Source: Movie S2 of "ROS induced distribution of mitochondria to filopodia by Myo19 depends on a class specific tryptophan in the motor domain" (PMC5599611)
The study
The authors work with cultured human U2OS cells and test how glucose starvation and reactive oxygen species affect Myo19, an actin-based motor bound to the outer mitochondrial membrane, and filopodia, which are thin actin-based protrusions. They also study a point mutation in the motor domain.

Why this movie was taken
It belongs to the live imaging of Myo19 and actin after stimulation with 0.2 mM hydrogen peroxide. Cells express full-length Myo19 tagged with Emerald (green) and Ruby-LifeAct, which labels actin (red). Mitochondria are not labelled separately. Single panel, apparently a cropped region at a cell edge; fluorescence at 37 °C. The printed clock (h:min:s) runs from 00:00:00 to 01:34:31 over 200 frames, about 28 s apart if evenly spaced. The exact delay between adding peroxide and the first frame is not stated. A scale bar is drawn without a value; the related figure uses 10 µm. The caption gives only the movie number, so the exact region shown is inferred. Bleaching is possible in long recordings.

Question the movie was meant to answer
Where is Myo19 relative to the cell edge and any actin protrusions over time, and does its position change as the protrusions change?

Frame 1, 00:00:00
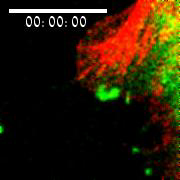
This is the edge of a U2OS cell, where an actin-built periphery meets the mitochondria-rich interior. Myo19 is anchored to the outer mitochondrial membrane by its tail and, in other work, walks toward actin barbed ends. Filopodial filaments point those ends at the tip, so an active motor could carry itself, and perhaps a mitochondrion, outward. The experiment asks whether peroxide stress, which can alter both actin and mitochondria, shifts Myo19 toward the edge and into protrusions.

At clock zero the cell holds a broad lobe packed with LifeAct-labelled bundles, which fan into short spikes at its margin. Most Myo19 lies deeper in the cell, as expected for a mitochondrial pool, although without a separate mitochondrial label that identity is inferred. Some Myo19 is already peripheral: a dense, curved cluster sits at the lobe's lower margin, probably a mitochondrion or a clump of them, with a small streak overlapping actin beside it. Separate Myo19 spots lie beyond the visible actin edge, one in line with a faint actin strand from the cell. They could mark filopodial tips whose thin shafts are too dim to see, or material left on the substrate. Because the peroxide delay is unknown, this may not be an unstimulated baseline.

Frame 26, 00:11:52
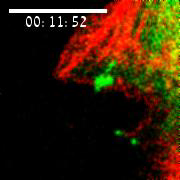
The cell reshapes its edge while Myo19 stays close to it. The actin lobe extends from a blunt fan into a tapered point, its LifeAct bundles now converging on the tip, as expected when filaments polymerise and align along one protrusion axis. No strong Myo19 accumulation appears at that tip. The dense Myo19 cluster remains at the lobe's lower flank but rounds up and repeatedly sends out short extensions into the lobe, then withdraws them. That flexible behaviour fits a peripheral mitochondrion or clump, though a motor pulling on it is not shown.

The two outlying Myo19 spots shift gradually outward and closer together, as actin fills in behind them. A thin LifeAct strand now reaches toward them, which favours filopodial tips over stationary residue on the substrate. The cluster drifts partly the same way, so some of this may be movement of the whole edge. Without an untreated comparison here, peroxide cannot be credited.

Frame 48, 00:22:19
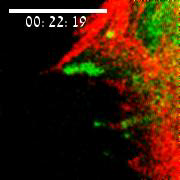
The Myo19 cluster moves into the narrowing lobe. It stays compact until about 19 min, then sends a thin extension toward the tip; the rest follows, and by 22:19 it is an elongated band just behind the tip. That is how a mitochondrion is drawn out and pulled along, but Myo19, microtubule motors or squeezing by the shrinking lobe could each do it. Meanwhile the lobe's LifeAct bundles merge into a tight cable and its outer margin pulls in. A thin strand now projects beyond it, either a new filopodium or a retraction fibre, with no Myo19 at its end.

A small Myo19 body appears near where the earlier extension ended, perhaps a detached fragment, and travels steadily away from the cluster into the actin bundles.

The outermost Myo19 spot advances and outpaces its neighbour, with a LifeAct strand trailing behind it and new Myo19 near the strand's base. This strengthens the filopodial-tip reading, although growth and motor transport cannot be separated.

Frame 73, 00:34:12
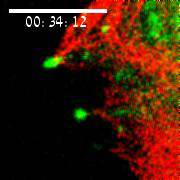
Myo19 now gathers at the ends of two protrusions, where filopodial actin would have its barbed ends, the direction this motor walks. At the lobe, the elongated band runs past the end of the LifeAct cable by about 24 min, drawing out a thin, wavy tail. By 26 min the front is compact and small pieces remain behind, and it then holds at the tip. If the bar is 10 µm, the body covers this last stretch at roughly 10–15 nm/s, several times slower than the 50–60 nm/s reported for mitochondria moved by Myo19 dimers on actin of demembraned cells (PMC9065997). A loaded or intermittent motor could do this, as could passive dragging. The arrest suggests that its track ends there.

The other protrusion also seems to load its tip from behind: a Myo19 streak spans base to tip at 24 min, then fades as the end spot swells and brightens. That makes substrate residue unlikely. The tip keeps advancing, but nearby cell edge advances too, so growth may carry it.

Both deposits are thicker than their strands, so each may be a mitochondrion or fragment, though none is labelled. Motor transport fits, but squeezing or microtubule motors remain possible. The small Myo19 body within the lobe's actin has nearly stopped.

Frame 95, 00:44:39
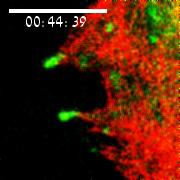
A second load of Myo19 reaches the lower protrusion's tip, repeating the base-to-tip filling seen earlier. Around 39 min a Myo19 streak appears on the LifeAct shaft. It draws out into a separate elongated piece, closes on the tip deposit while that deposit is itself advancing, and by 44:39 joins it as a tail. Because the streak outpaces the tip, growth of the protrusion cannot alone account for its travel. Movement toward barbed ends by Myo19 fits, probably hauling a mitochondrial fragment, although contact does not prove membrane fusion. The tip's own advance roughly matches that of the cell edge below, so it may simply be carried.

The lobe's Myo19 stays parked at its tip even as the actin behind it loosens, so retention does not need the tight cable. Between the two protrusions the margin smooths into an actin-lined concave arc, as expected of an edge under tension between adhesions. Below, a new actin spike extends well past a small Myo19 spot, so not every protrusion carries Myo19 at its end.

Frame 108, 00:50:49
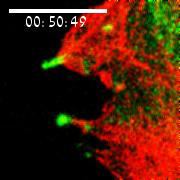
Both protrusions keep their Myo19 at the tip, but the two deposits change shape in opposite ways. At the lower tip the newly arrived tail is taken up within about two minutes, leaving a round body that barely advances, so loading has paused while retention continues. At the upper tip Myo19 stays compact until about 47:30, then stretches into a rod whose rear overlaps LifeAct. Its front moves little while fresh actin bundles converge on its base, so actin advancing along it, or pulling its rear, probably explains the stretch better than forward transport.

Another small Myo19 spot, nearly stationary until about 47:30, then moves outward to the lower protrusion's shaft. The neighbouring actin spike merges with that shaft, so the spot may be walking or riding along with it.

Between the protrusions, the smooth actin arc proves short-lived: it breaks up and the edge retreats slightly. A dense actin wedge forms at the margin, and a LifeAct focus persists beside diffuse Myo19; its identity is unclear.

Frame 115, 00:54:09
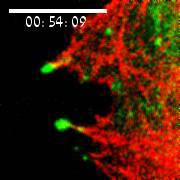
Both protrusions pull trailing Myo19 toward their tips, while actin in the upper lobe loosens. At the upper tip, the rod holds until about 52:15, then shortens from its rear and is compact by 53:40. Its front barely moves, so Myo19 collects at an anchored end, leaving faint signal along the LifeAct shaft. Barbed-end-directed motor activity fits, as does elastic recoil of a stretched mitochondrion. Either way, any rearward pull proposed earlier did not last.

A third load is probably starting on the lower protrusion: the small Myo19 spot near its base slides along the shaft and narrows its gap to the nearly stationary tip. The two spots below shift outward as nearby actin spikes extend.

The lobe's LifeAct sheet opens into a coarse mesh, and the wedge and LifeAct focus between the protrusions dissolve. Because actin stays dense below, bleaching alone is unlikely; local disassembly or thinning fits better. The small Myo19 body inside the lobe hardly moves, while another spot settles at a cusp of its margin.

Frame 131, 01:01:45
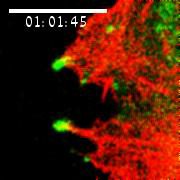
The upper protrusion shortens and takes its Myo19 back with it, so Myo19 stays at the tip even when the tip is not advancing. Most of this recoil happens by about 56:30, then the tip nearly stops, so the end I called anchored was held only temporarily. Loss of tip adhesion with actomyosin pull or rearward actin flow would explain this; detachment of Myo19 would not. As lobe actin closes up behind the tip, Myo19 stretches rearward over LifeAct, then ends with a compact front and a thin trailing tail.

The lower protrusion receives its third load: Myo19 on the shaft reaches the tip deposit as a drawn-out tail by about 56 min and is taken up gradually over the next five minutes, leaving the deposit elongated. The tip hardly moves during that approach, so this again favours transport along the shaft. LifeAct on this shaft brightens after about 58 min and overlaps more of the deposit, so actin is probably building up alongside the Myo19 body as well as behind it.

The lobe's LifeAct mesh refills, most clearly after 59 min, which argues against bleaching and suggests actin reassembly, although a focus change could contribute. Its lower margin grows spikes without visible Myo19 at their ends, while the cusp spot stays in place.

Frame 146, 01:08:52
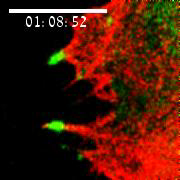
Filopodial actin now outgrows Myo19 at the lower protrusion. LifeAct overlaps the deposit along its length, but no LifeAct stands out ahead of it until about 1:07; by 1:08:52 a short LifeAct tip projects beyond it. The bundle has therefore probably extended along or past the Myo19 body, with polymerisation outpacing a motor that carries a bulky load, perhaps a mitochondrion. This weakens the idea that Myo19 simply stops where its track ends. A channel offset is unlikely, because the upper deposit shows no such rim.

The upper protrusion keeps Myo19 at its end and takes in the thin tail, moving slightly with its lobe. At the lobe's cusp, a new filopodium grows after about 1:06 while the Myo19 spot stays at its base, so actin can extend without taking Myo19 along. The small spots below move further outward.

Between the protrusions, actin spikes from both sides meet in an arc by 1:05:33. It breaks within about a minute and its upper part folds into loops, consistent with tension or local disassembly.

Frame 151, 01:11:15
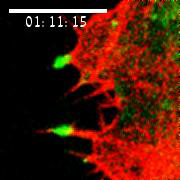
Actin growth and Myo19 position separate further at the lower protrusion. Its leading LifeAct tip, first a short nub, lengthens into a thin filament, mostly after 1:10, while the Myo19 deposit keeps its place relative to the cell and only tapers at its front. Polymerisation there evidently does not need Myo19 at the very end. The deposit is probably too bulky to enter so thin a bundle, or is held by the thicker shaft behind. The upper deposit, by contrast, stays elongated and still caps its protrusion with no visible actin beyond.

The cusp filopodium lengthens until about 1:10:18, then stalls, its Myo19 still at the base. Below, a LifeAct strand emerges toward the outermost small Myo19 spot and reaches its position as the spot dims, supporting a previously faint filopodial shaft.

Between the protrusions, the folded actin loops open into spikes. A new one rises from the lower shaft's base and nearly meets another from above, rebuilding a bridge. The whole field's shift is probably drift, not retraction.

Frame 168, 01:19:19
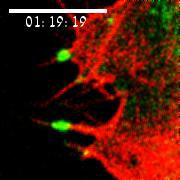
Actin now outgrows Myo19 at the upper protrusion too, so the earlier contrast between the two tips no longer holds. Its deposit is still an elongated cap until about 1:14, with no detectable LifeAct ahead of it. A short LifeAct nub then shows by 1:15 and lengthens into a thin filament, while Myo19 rounds up against the lobe, its front drawing back by roughly 0.7 µm if the bar is 10 µm. Polymerisation, or a bundle sliding past the deposit, could do this; a dim older filament rising into focus is less likely but not excluded. The rounding fits a mitochondrial body relaxing after stretch. The lower deposit nearly keeps its place behind its own persistent filament.

The cusp filopodium resumes growth and lengthens about one and a half times, from nearly 3 to more than 4 µm, with Myo19 still at its base, again showing extension without Myo19 at the tip.

Between the protrusions, the spikes and loops give way to a thick, smooth actin arc, clearest from 1:17:54, probably bundling under tension. Faint strands cross the gap in front of it, either thin filopodia or retraction fibres, without clear Myo19.

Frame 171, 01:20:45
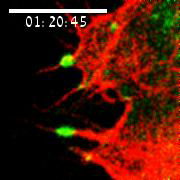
Both large Myo19 deposits stay put relative to the cell while the actin ahead of the upper one keeps changing, so position and protrusion growth remain uncoupled. After allowing for a shared shift of the whole field, probably drift, the filament beyond the upper deposit lengthens modestly and becomes easier to see. Polymerisation at its tip fits, though a dim end rising into focus could add to this. The lower deposit shows no clear change, and its leading filament remains.

The cusp filopodium bends: its shaft bows and its faint far end kinks by 01:20:45, while Myo19 stays at the base. A thin actin bundle that is free along much of its length would flex this way, so this looks like bending rather than growth.

In the gap, the straight actin spike curls into a hook by 01:20:16, perhaps as tension on it slackens, and a short spike forms beside it. The thick arc below holds its shape, suggesting that its attachments still bear load.

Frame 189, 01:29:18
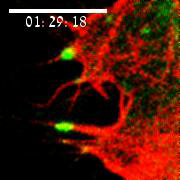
Myo19 stays behind the leading filaments of both large protrusions while the cell remodels the actin between them. After subtracting a whole-field shift, mostly between 01:27:52 and 01:29:18, neither deposit moves outward along its shaft. Measured against the small Myo19 body inside the lobe, both instead draw inward slightly, the upper one by about 0.5 µm with its margin and the lower by about 0.3 µm, if the bar is 10 µm. Slow edge retraction or rearward actin flow could carry them. Filaments still extend beyond both, so their stop remains better explained by retention than by running out of actin.

The cusp filopodium bows further, its Myo19 still at the base. A second LifeAct branch from that base becomes distinct by about 01:26:27 as the faint strands across the gap disappear; it could be new growth or one of those strands swinging free. No Myo19 is visible at its end. The hooked actin reopens into spikes, while the thick arc lengthens toward the lobe and separates into two strands, probably as crosslinked bundles splay under tension.

Below, a thin filopodium becomes distinct from the neighbouring edge, carrying a small Myo19 spot near its end, so small loads can still occupy such shafts. The lobe's coarser mesh and dimmer Myo19 body appear mainly with the late shift, so a focus change may contribute.

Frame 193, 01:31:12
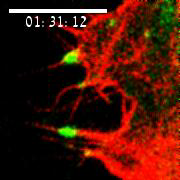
Filopodial actin keeps lengthening and rearranging around Myo19 that stays where it was. Once the whole-field shift is subtracted, neither large deposit moves along its shaft. The upper one changes from round to wedge-shaped as its rear spreads over LifeAct at the lobe, which fits a soft, probably mitochondrial body being pulled or pressed against its base. The filament ahead of the lower deposit becomes clearer, while the one ahead of the upper deposit brightens and fades, so its length cannot be judged.

In the thin filopodium below, LifeAct now runs well beyond the small Myo19 spot, which dims and falls slightly behind. My earlier placement of that spot near the end therefore no longer holds: actin can outrun small loads too.

At the cusp, the second branch lengthens slightly, without visible Myo19 at its end. In the gap, the arc's two strands splay wider and a thin strand closes a small loop beside the spike, consistent with bundles separating and rejoining under tension.

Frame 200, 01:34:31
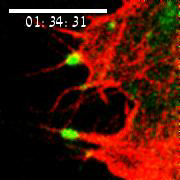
Myo19 ends the recording held at the bases of thin filaments, while actin goes on changing ahead of it. Allowing for a small whole-field shift, neither large deposit travels along its shaft. The upper one fluctuates between wedge and compact shapes, fitting a soft, perhaps mitochondrial body under varying pull.

The filament ahead of it becomes continuous, but a faint trace already reached about as far at 01:31:12. It has therefore probably thickened or come into focus rather than grown much.

At the cusp, the filopodium and its second branch persist with Myo19 still at their base. From about 01:33, faint LifeAct strands appear inside the gap, either fine protrusions or retraction fibres. Below, the thin filopodium and its Myo19 spot fade together, so a focus change or shaft thinning is likelier than Myo19 leaving.

Across the movie, Myo19 enters protrusions and reaches their visible ends, but later actin extension does not require it there. Without an untreated comparison, peroxide's role remains unresolved.

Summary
Myo19, anchored to outer mitochondrial membranes, can walk toward actin barbed ends, which lie at filopodial tips. At first most Myo19 sits deeper in the cell, with a dense cluster at the lobe's flank and separate spots beyond visible actin. From about 19 to 26 min the cluster stretches and moves to the tip of the narrowing lobe. The lower protrusion receives Myo19 from its base at about 24 and 39–44 min; a third load moves onto its shaft from about 48 min, reaches the deposit as a tail by about 56 min and is absorbed by about 1:01. The later loads clearly outpace the tip, so transport along actin, perhaps of mitochondrial fragments, fits best. The upper tip recoils after 54 min with Myo19 still at its end. From about 1:07 below and 1:15 above, thin LifeAct filaments appear beyond both deposits. From about 1:09 to the end, both deposits draw inward relative to the small Myo19 body inside the lobe, by roughly 1.4 µm above and 1.2 µm below if the bar is 10 µm. Between the protrusions, actin repeatedly bridges, breaks and re-forms a thick arc.

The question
The movie answers this partly: position is clear, cause is not. Myo19 changes from an edge-associated cluster (00:00:00) to end caps on two protrusions (00:44:39), and remains terminal at 01:01:45 after the upper one recoils. Its position therefore follows the protrusions during this phase. By 01:20:45 and 01:34:31 actin extends past both deposits, which do not advance with it but slowly retreat. Not every protrusion carries Myo19 at its end: the cusp filopodium grows with Myo19 at its base. The paper's Movie S1, the wider field from which this region was cut, shows thin LifeAct protrusions increasing about threefold around both cells from roughly 50 min on, so the late actin growth is not special to this corner or to edges with Myo19 caps. S1 and S3 show the same field and give no untreated or motor-mutant comparison, so peroxide and motor activity cannot be credited. Diffuse Myo19 signal in this cell also falls by more than half, from bleaching or redistribution, so fading of small spots need not mean departure.

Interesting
First, the lower protrusion receives Myo19 in successive loads. This could mean pulsed delivery of mitochondrial pieces. The second and third loads travel at only about 5–15 nm/s, below the 50–60 nm/s reported for Myo19-dimer-driven mitochondria on actin of demembraned cells (PMC9065997), so the motor may be loaded or intermittent. I am confident of the repeated arrivals, less so of cargo and motor. A matrix marker, the motor mutant and nocodazole would separate Myo19 transport from microtubule transport.

Second, filaments appear beyond both deposits within about eight minutes. No LifeAct stands above background ahead of either deposit earlier, which makes dim older filaments less likely, and LifeAct overlaps the lower deposit before emerging from it. Actin may outgrow a bulky load, or nucleate beside it. I am confident of the late separation and fairly confident that it is growth. A membrane marker, a tip marker such as VASP and photoactivatable actin would show where subunits add; formin or Arp2/3 inhibition would test the source.

Third, the arc between the protrusions breaks, re-forms and splays into two strands. It may be a contractile bundle spanning adhesions. I am confident of the remodelling, but tension is a guess. Laser cutting should cause recoil, and myosin-II and paxillin imaging would test contractility and anchorage.

